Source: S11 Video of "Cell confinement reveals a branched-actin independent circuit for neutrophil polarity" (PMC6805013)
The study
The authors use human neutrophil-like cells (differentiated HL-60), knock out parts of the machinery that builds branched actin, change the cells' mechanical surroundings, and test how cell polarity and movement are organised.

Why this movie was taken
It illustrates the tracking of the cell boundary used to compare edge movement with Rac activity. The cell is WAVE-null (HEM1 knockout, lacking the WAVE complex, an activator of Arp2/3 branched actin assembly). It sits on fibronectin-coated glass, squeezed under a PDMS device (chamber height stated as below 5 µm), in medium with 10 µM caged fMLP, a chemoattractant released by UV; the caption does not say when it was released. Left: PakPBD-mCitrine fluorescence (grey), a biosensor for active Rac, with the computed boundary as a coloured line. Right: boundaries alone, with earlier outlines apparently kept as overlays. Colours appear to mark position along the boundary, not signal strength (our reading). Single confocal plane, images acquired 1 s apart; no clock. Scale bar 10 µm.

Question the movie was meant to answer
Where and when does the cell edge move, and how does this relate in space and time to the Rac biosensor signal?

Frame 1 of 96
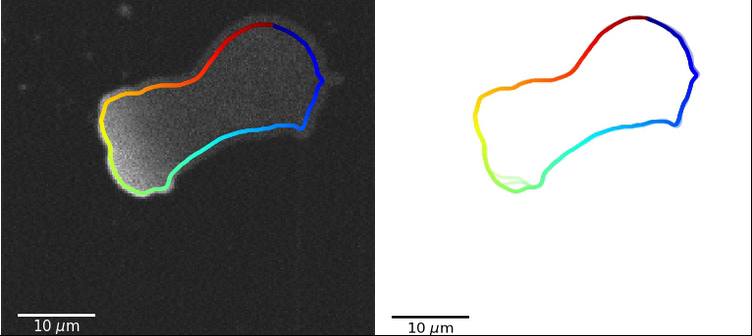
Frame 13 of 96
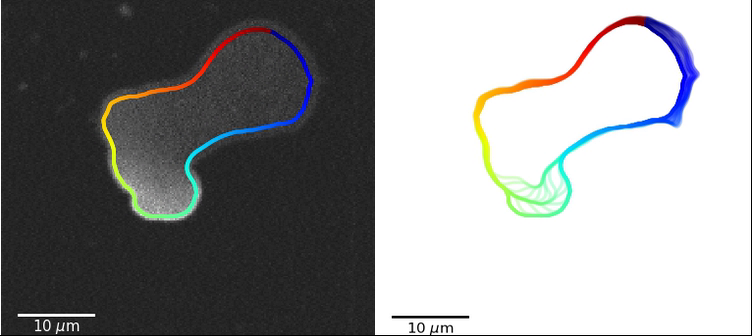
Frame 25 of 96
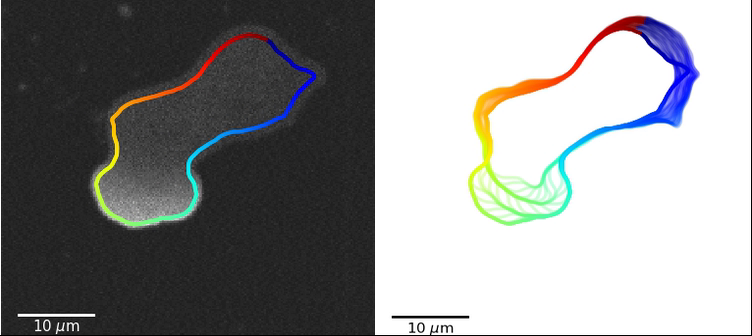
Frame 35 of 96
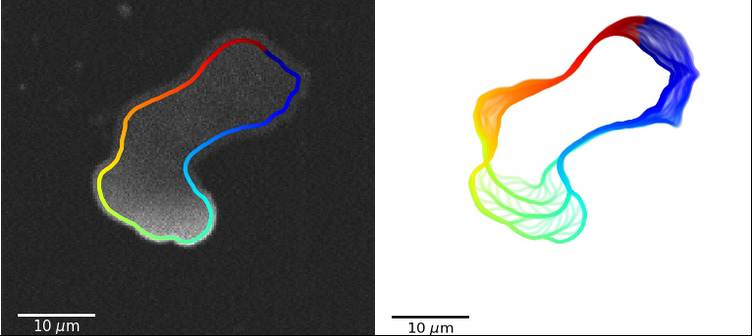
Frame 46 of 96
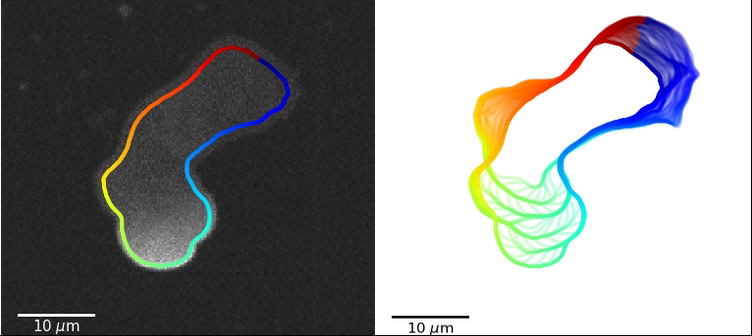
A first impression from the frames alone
One protruding zone zigzags across the front, reversing at the flanks without splitting. Seen: at most moments only one part of the front moves outward. It travels to the concave corner (frames 3-9), back to the outer flank (11-20), to the concave side (28-33), to the outer side (39-41), back again (44-49), to the outer corner (55-60), and on. A notch marks its moving margin (frames 13, 20, 35, 46, 63) and the edge behind it stops. Established: blebs can enlarge by membrane peeling from cortex, and actin waves can also travel sideways. Inference: fresh cortex behind the zone acts like a refractory trail, and firmer flank cortex may reflect it. The background does not describe regular reversal of a single protrusion in a cell lacking WAVE.

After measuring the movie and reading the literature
A single bulge sweeps back and forth
In a squeezed neutrophil-like cell lacking the WAVE complex, the front advances through one narrow bulge that sweeps back and forth and turned nine times in 96 seconds, which the authors already reported and plotted for this very cell.

Neutrophil-like cells without the WAVE complex cannot build a normal branched-actin front, yet when squeezed they move. The first reader saw that this cell's front advances through a single patch that zigzags. That is correct for this one cell.

What is untested comes first. This movie has no cortex marker and no perturbation, so neither a refractory trail, nor reflection by firm flanks, nor a limit set by Rac can be proved from it.

Seen: I mapped edge speed around the outline in every frame. In 79 of 95 one-second intervals exactly one part of the front moves outward, in 16 none, and in none two. The moving zone is about 4 um wide, travels sideways at about 1.5 um/s and turns nine times between frames 6 and 78, typically every 8 s. The zone is not unbroken: it stops in frames 22-24, then a new bump starts.

The zigzag repeats in the other WAVE-null Rac movie (one cell, 11 reversals), is visible but not countable in the F-actin movie, and is not sustained in the wild-type cell measured. Two or more zones appear in 2 of 204 and 7 of 185 intervals of the two WAVE-null movies, so 'always one' holds only for the main cell.

In the F-actin movie the advancing lobe is poor in actin and older cortex remains beneath it. This supports a bleb whose margin peels sideways. A fixed refractory time fits poorly, because at turns the zone goes straight back over fresh edge; intervals between passes range from 3 to 55 s. Reflection at the flanks remains open. The authors' view is that Rac marks where blebs may travel. My nine turns lie a median 1.7% of perimeter from the Rac boundary versus 5.7% by chance (p = 0.006), but a lower threshold removes the effect (p = 0.18), and higher ones put up to five turns outside the zone. I therefore drop my earlier claim that some turns occur well inside the Rac zone.

The observation is not new. The paper calls it a serpentine pattern, contrasts it with circus movements, and reports that ROCK inhibition leaves only finger-like protrusions. Fig 6E and 6G show this cell, Fig 6H pools 169 reversals, and S5 Fig B is its kymograph with nine circled reversals within about 2 s of mine. That agreement is not independent, since I used the authors' outlines. The kymograph check proposed by the first reader is already published.

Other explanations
1. Refractory trail of fresh cortex (first reader), about 20% as a fixed waiting time. For: the edge behind the zone stops, and in S9 its actin refills over seconds. Against: intervals between passes at one point range from 3 to 55 s, and at turns the zone returns over edge just extended (5 of 115 intervals under 4 s). Not tested: cortex age, or any recovery state that depends on position.
2. Firmer flank cortex reflects the bleb, about 45%, compatible with the Rac reading. For: bright flank cortex in S9. No stiffness or cortex-density test can be run on this movie. The argument against it from turns in mid-front is weak, because their distance from the boundary shrinks with threshold (frame 64: 12 down to 3.7%).
3. Lateral actin wave, about 5%. Against: F-actin-poor lobe in S9, ROCK dependence.
4. Independent blebs only seeming linked at 1 s sampling, about 5%. For: stall and restart at frames 22-26. Against: the zone moves about 1.5 um per frame and is about 4 um wide, so successive positions overlap. Faster imaging is needed to exclude it.
5. Tracking artefact, under 2%. Notches visible in raw fluorescence. My kymograph uses the authors' outlines, so its match to theirs is not independent.

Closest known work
PMC6805013 (opened): the source; same cell, same reversals, same kymograph. Nothing of the observation is left as new. It explains reversals by a Rac permissive zone rather than refractory or stiff cortex, and says classical circus movements reverse only occasionally; I did not open the papers it cites for that (refs 58, 59). PMC5532237 (opened by passages): Dictyostelium blebs favour concave edge sites; no back-and-forth bleb in the passages read. PMC9337749 (opened by word search): no match for circus movements. Eight searches found no other paper on zigzag blebs; other hits seen as openings only.

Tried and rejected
Second simultaneous front zone in this cell: none above 0.23 um/s, although the method finds small rear extensions here and multiple zones in wild type. Lag between edge speed and Rac: too flat. Turns well inside the Rac zone: threshold-dependent, withdrawn. S9 reversal count: four called, three of them at frames 160-162 near a segmentation fault, so not used. S9 showed two or more zones in 7 of 185 intervals and S10 in 2 of 204; these count against 'always one zone' or are segmentation noise, not resolved. S12 has a segmentation fault near frame 250. S14: 5 s sampling, mostly fingers.

